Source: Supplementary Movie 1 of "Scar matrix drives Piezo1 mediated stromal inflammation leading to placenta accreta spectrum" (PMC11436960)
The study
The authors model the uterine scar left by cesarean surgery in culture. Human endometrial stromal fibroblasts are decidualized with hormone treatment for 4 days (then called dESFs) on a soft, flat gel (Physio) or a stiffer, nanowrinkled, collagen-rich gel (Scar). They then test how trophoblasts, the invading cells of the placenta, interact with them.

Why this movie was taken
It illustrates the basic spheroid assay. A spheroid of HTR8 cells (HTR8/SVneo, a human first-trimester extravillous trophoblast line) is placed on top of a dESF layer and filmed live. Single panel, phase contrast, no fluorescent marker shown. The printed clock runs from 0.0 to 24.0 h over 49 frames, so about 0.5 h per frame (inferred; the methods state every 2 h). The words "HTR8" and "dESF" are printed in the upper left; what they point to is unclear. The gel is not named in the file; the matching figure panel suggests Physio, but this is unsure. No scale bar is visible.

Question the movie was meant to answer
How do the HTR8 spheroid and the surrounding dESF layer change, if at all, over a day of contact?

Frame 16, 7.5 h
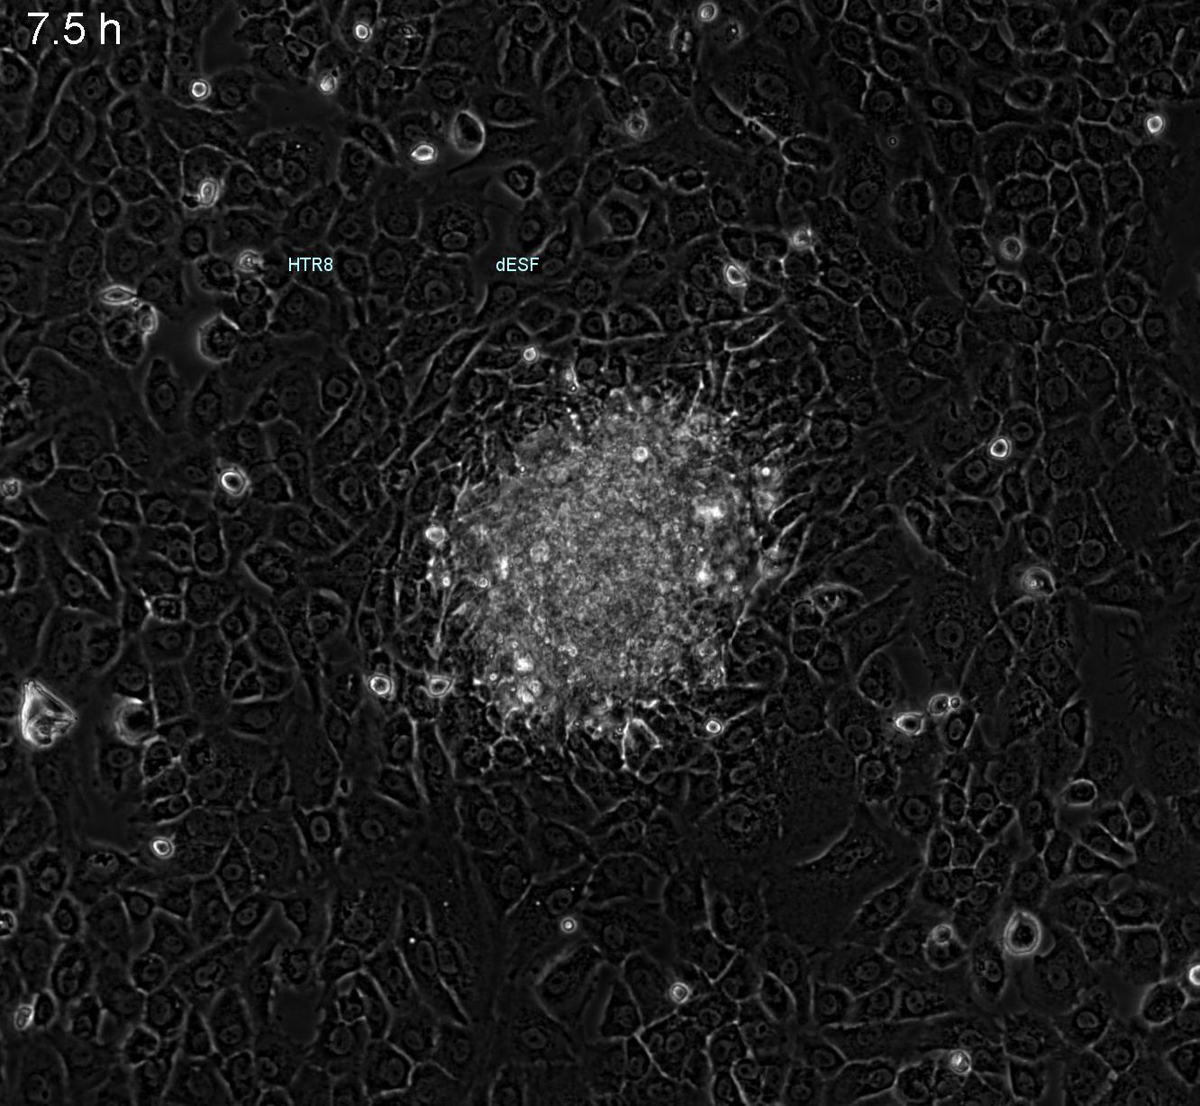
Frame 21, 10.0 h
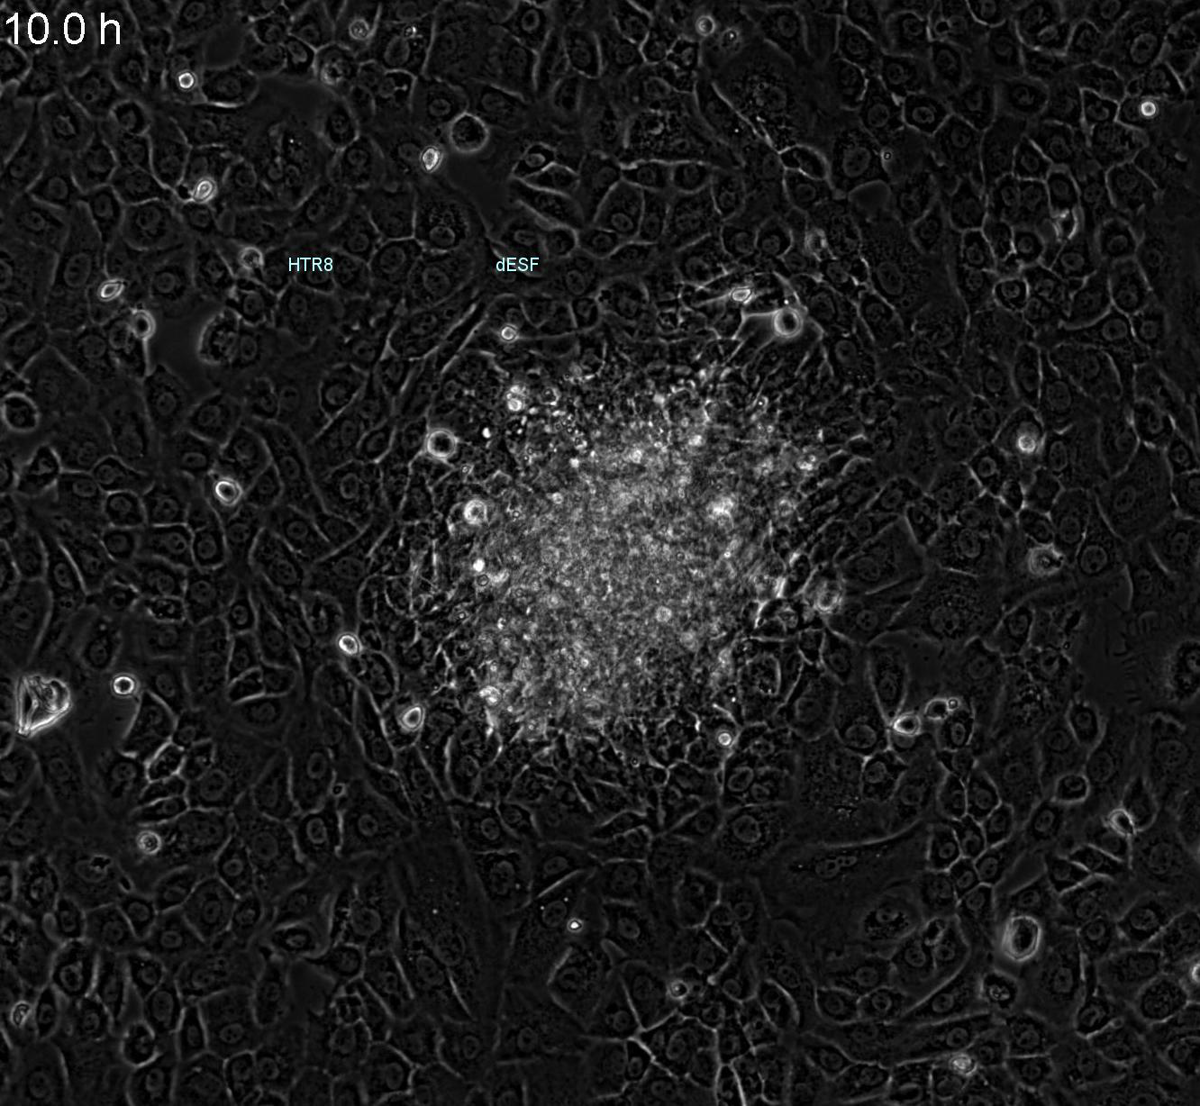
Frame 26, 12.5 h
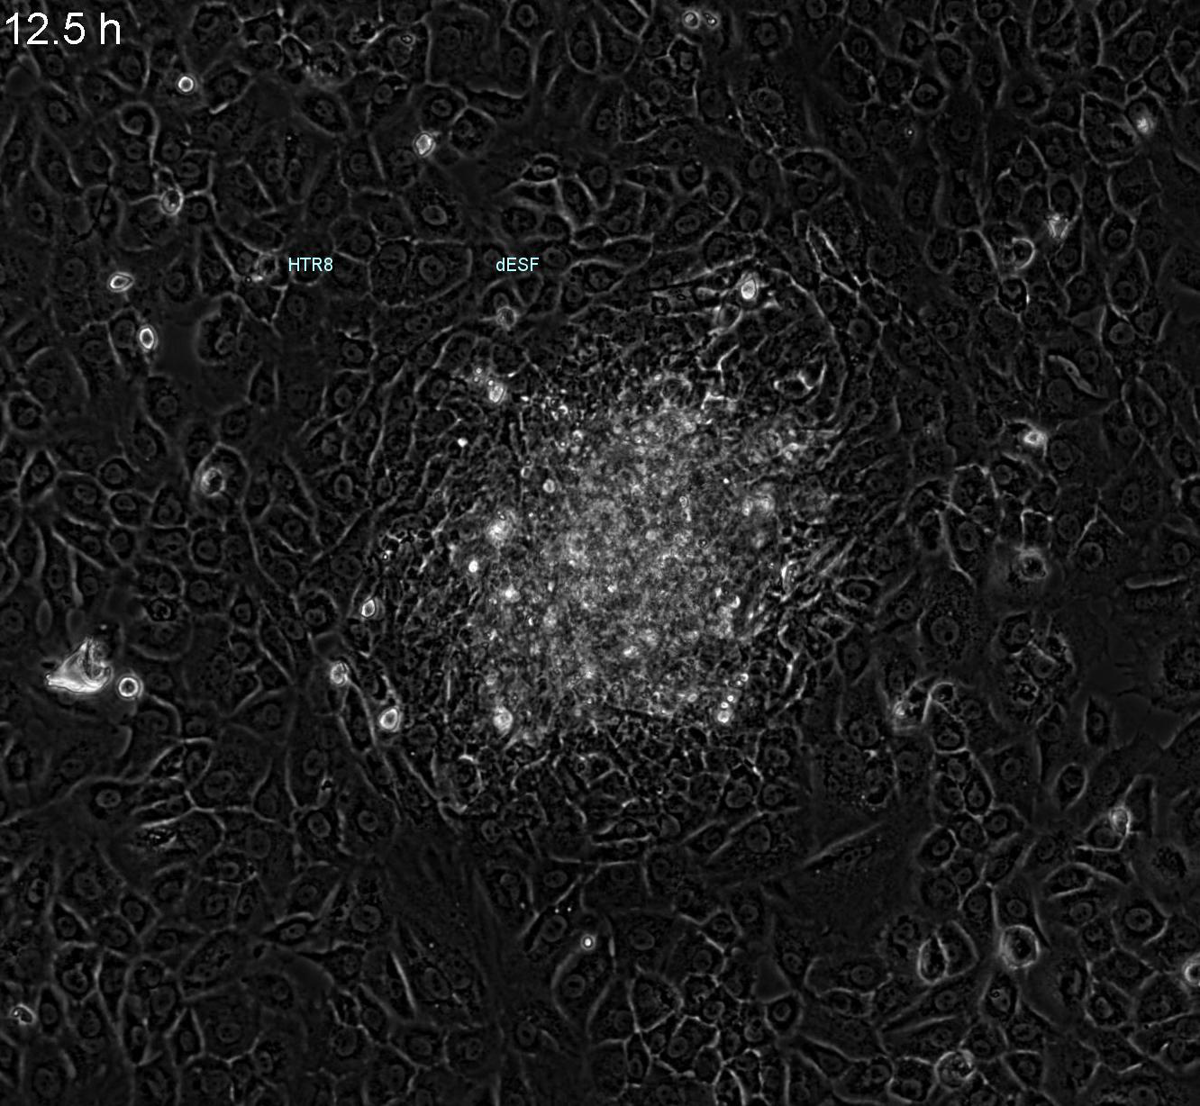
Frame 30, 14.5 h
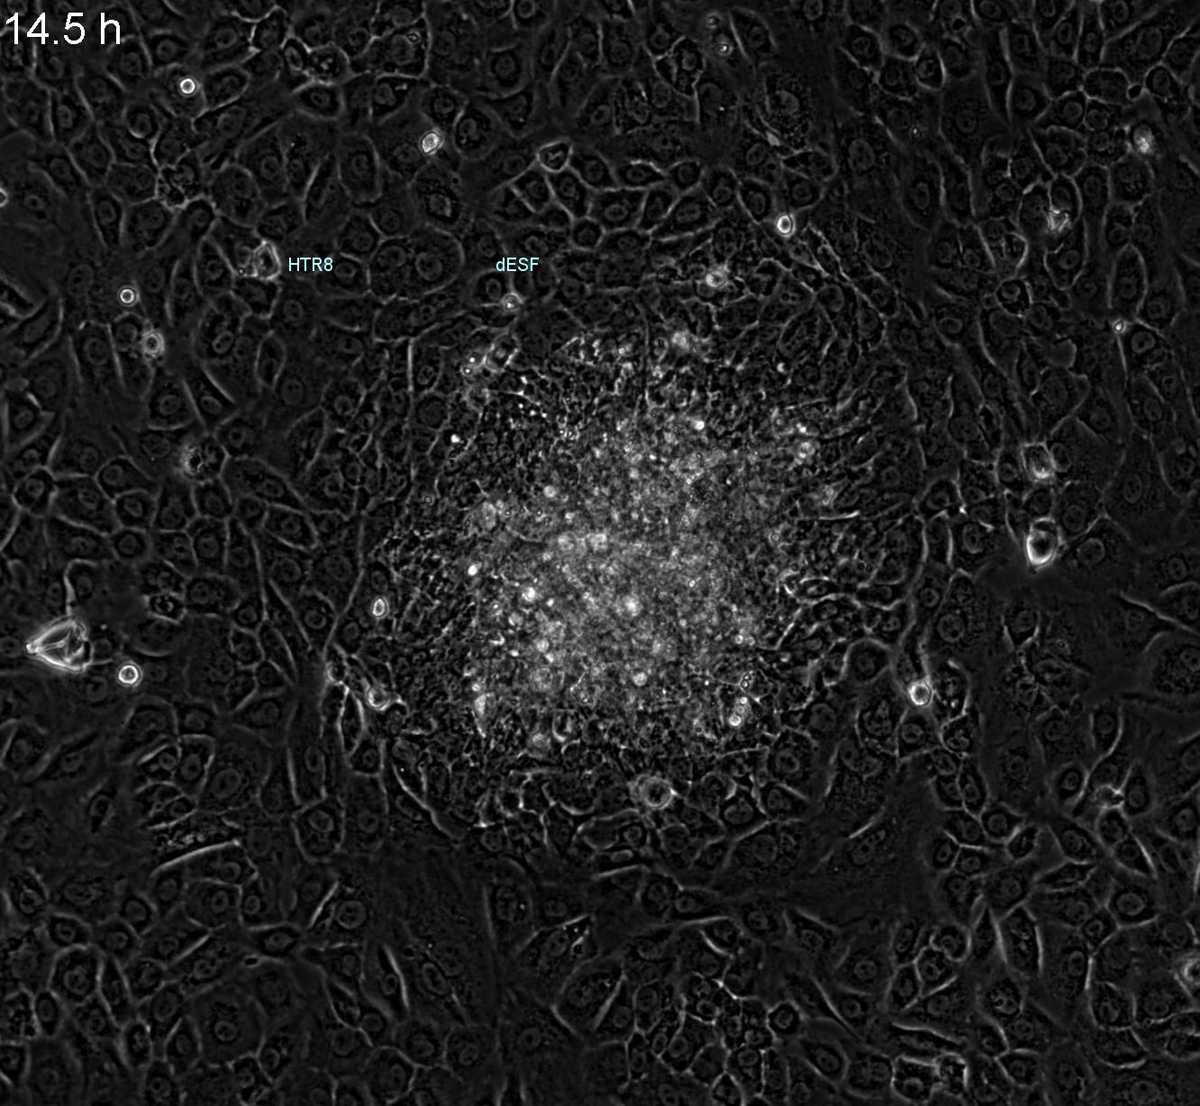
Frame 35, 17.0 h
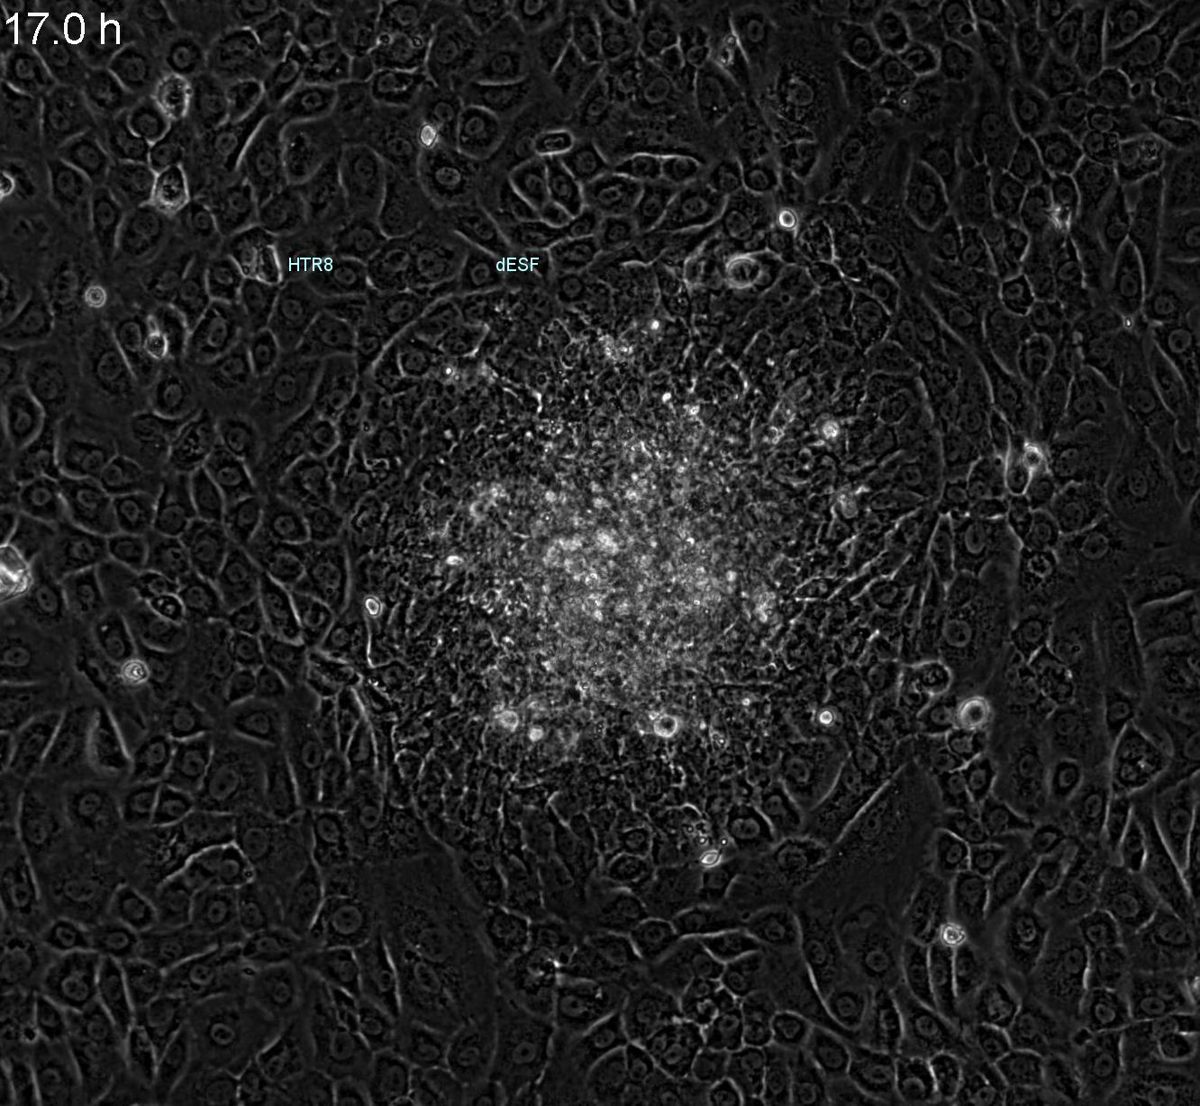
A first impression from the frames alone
Rim cells that divide are large and start as broad, flat cells, so some may be host cells re-entering division. Seen: several cells that round and become pairs are much larger than the small, crowded belt cells. Some were broad, flat cells at or beyond the edge beforehand, such as below the mound at 6.5 h and 18.0 h and at the upper right at 8.0-8.5 h. Clear pairs were not found in the distant layer. Established: decidualized stromal cells generally divide little. Inference: stretch, contact or trophoblast signals may push host cells back into the cycle locally; undifferentiated stromal cells or fully spread HTR8 cells are the main alternatives. The notes raise identity, but the size contrast is an extra clue.

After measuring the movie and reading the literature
One resident layer cell probably divides near mound
As a ball of placental cells spreads over uterine stromal cells, cells at its edge divide; of 12 such edge cells traced backwards, one was probably already in the layer at the start, two came from the ball's side and nine could not be assigned, so nothing shows that contact makes stromal cells divide.

The tests that would settle this - labels, EdU, a spheroid-free layer, division rates by distance - cannot be run on this unlabelled movie. What follows is lineage tracing in 12 rim cells.

As the spheroid flattens over the layer, cells at its rim round up. Seven of the 12 traced gave a clear touching pair, for example at 6.5 h below the mound, 10-10.5 h above it, 18 h below it and 24 h, with separating plates. Five rounded without a clean pair, including the large upper-right cell at 8.0-8.5 h. So rim division is real, but not in every case the first reader named.

Origins: one resident, two from the mound side, nine unassigned. The broad mother of the 6.5 h pair fills a gap that was empty at 0-2 h and was entered from the mound side by 4.5 h; the large cell rounding at 8.0 h follows a lamella emerging beside the mound. Both look like spread HTR8 cells, though displaced stromal cells are not excluded. Broad shape is therefore not a host marker. Rings fitted in 12 events span 11-16 px in radius; dividing belt cells were not measured, so the size contrast is untested.

The 18 h divider is different. By eye it traces to the first frame, in the layer about 95 px beyond the spheroid, and it was squeezed into a thin band before dividing. The automatic track supports this only to about 14.5 h; it then runs 13-17 px below the visual track. The two nearest cells were also layer residents, but a swap with a mound cell is not excluded. I call residency probable, about 0.75; stromal identity is inferred.

Induction is untested. No clear far pair was seen in 80 of 97 candidates, but 17 late ones were not displayed, one of 12 control events scored too low to be caught, and with one host-like event near and none far (roughly 153 against 377 crude nuclei) no rate difference can be claimed. No other opened movie (0 of 3) could test it.

In Fig. 1, the Methods and searched supplements I found no division analysis; Figs. 2-7 and supplementary images were not opened. Four-day decidualization of primary fibroblasts makes residual cycling an ordinary explanation. PMC5562808 already reports that EVT medium raises proliferation of decidualized stroma, with HTR8 medium as the control. What remains new is a single probable lineage.

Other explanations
1) All dividers are HTR8 (0.25). For: 2 of 3 assignable mothers came from the mound side; HTR8 is a proliferating line (established). Against: the f36 lineage, 1 of 3, begins in the layer.
2) Contact, stretch or trophoblast signals push stromal cells back into division locally (0.07). For: the f36 cell was compressed for hours before dividing; no clear far pair among 80 displayed candidates. Against: one host-like event, no spheroid-free control, incomplete screen; crude f25 ring counts (377 at r>400, 153 at 250-400 px) make one event near against none far uninformative.
3) Residual cycling of incompletely decidualized ESFs. For: primary ESFs, 4 days cAMP/MPA in 2% FBS. Part of the preferred explanation; cannot be separated from rival 2 here.
4) Rounding or death read as division: applies to three far sites and possibly to 5 of 12 rim cells without a clean pair; excluded for the 7 pairs.

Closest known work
PMC5562808 (opened, keyword passages) is nearest: primary EVT conditioned medium enhanced proliferation of decidualized human endometrial stromal cells (xCELLigence, n=4), as did profilin 1 (n=3). Same: trophoblast factors and growth of decidualized stroma. Differs: bulk impedance, no contact, no lineage, 12-day decidualization, and HTR8/SVneo medium was the control, which weakens any extrapolation to HTR8. What is left as new: one probable live lineage of a layer resident dividing beside an HTR8 mound. PMC3131303 (abstract only): HTR8/SVneo has a side population. PMC12320386 (abstract only): decidual NK proliferation, not stromal.

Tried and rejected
Broad shape as a host marker: rejected; two broad mothers came from the mound side and the one resident was compact. Large size as a host marker: unsupported; rings span 11-16 px and no belt divisions were measured. Far rounding as division: rejected on inspection. f48-49 as a host case: not shown; the nearby triangular resident stayed undivided and the mother was lost. f21 (787,320) seems to enter from the left, unassigned. f44 (466,367) showed no clear pair. Low-threshold far screen gave 502 candidates, unusable. Automatic f36 track rejected as proof after about f30 because it departs from the visual track. Per-cell division rates not estimated.

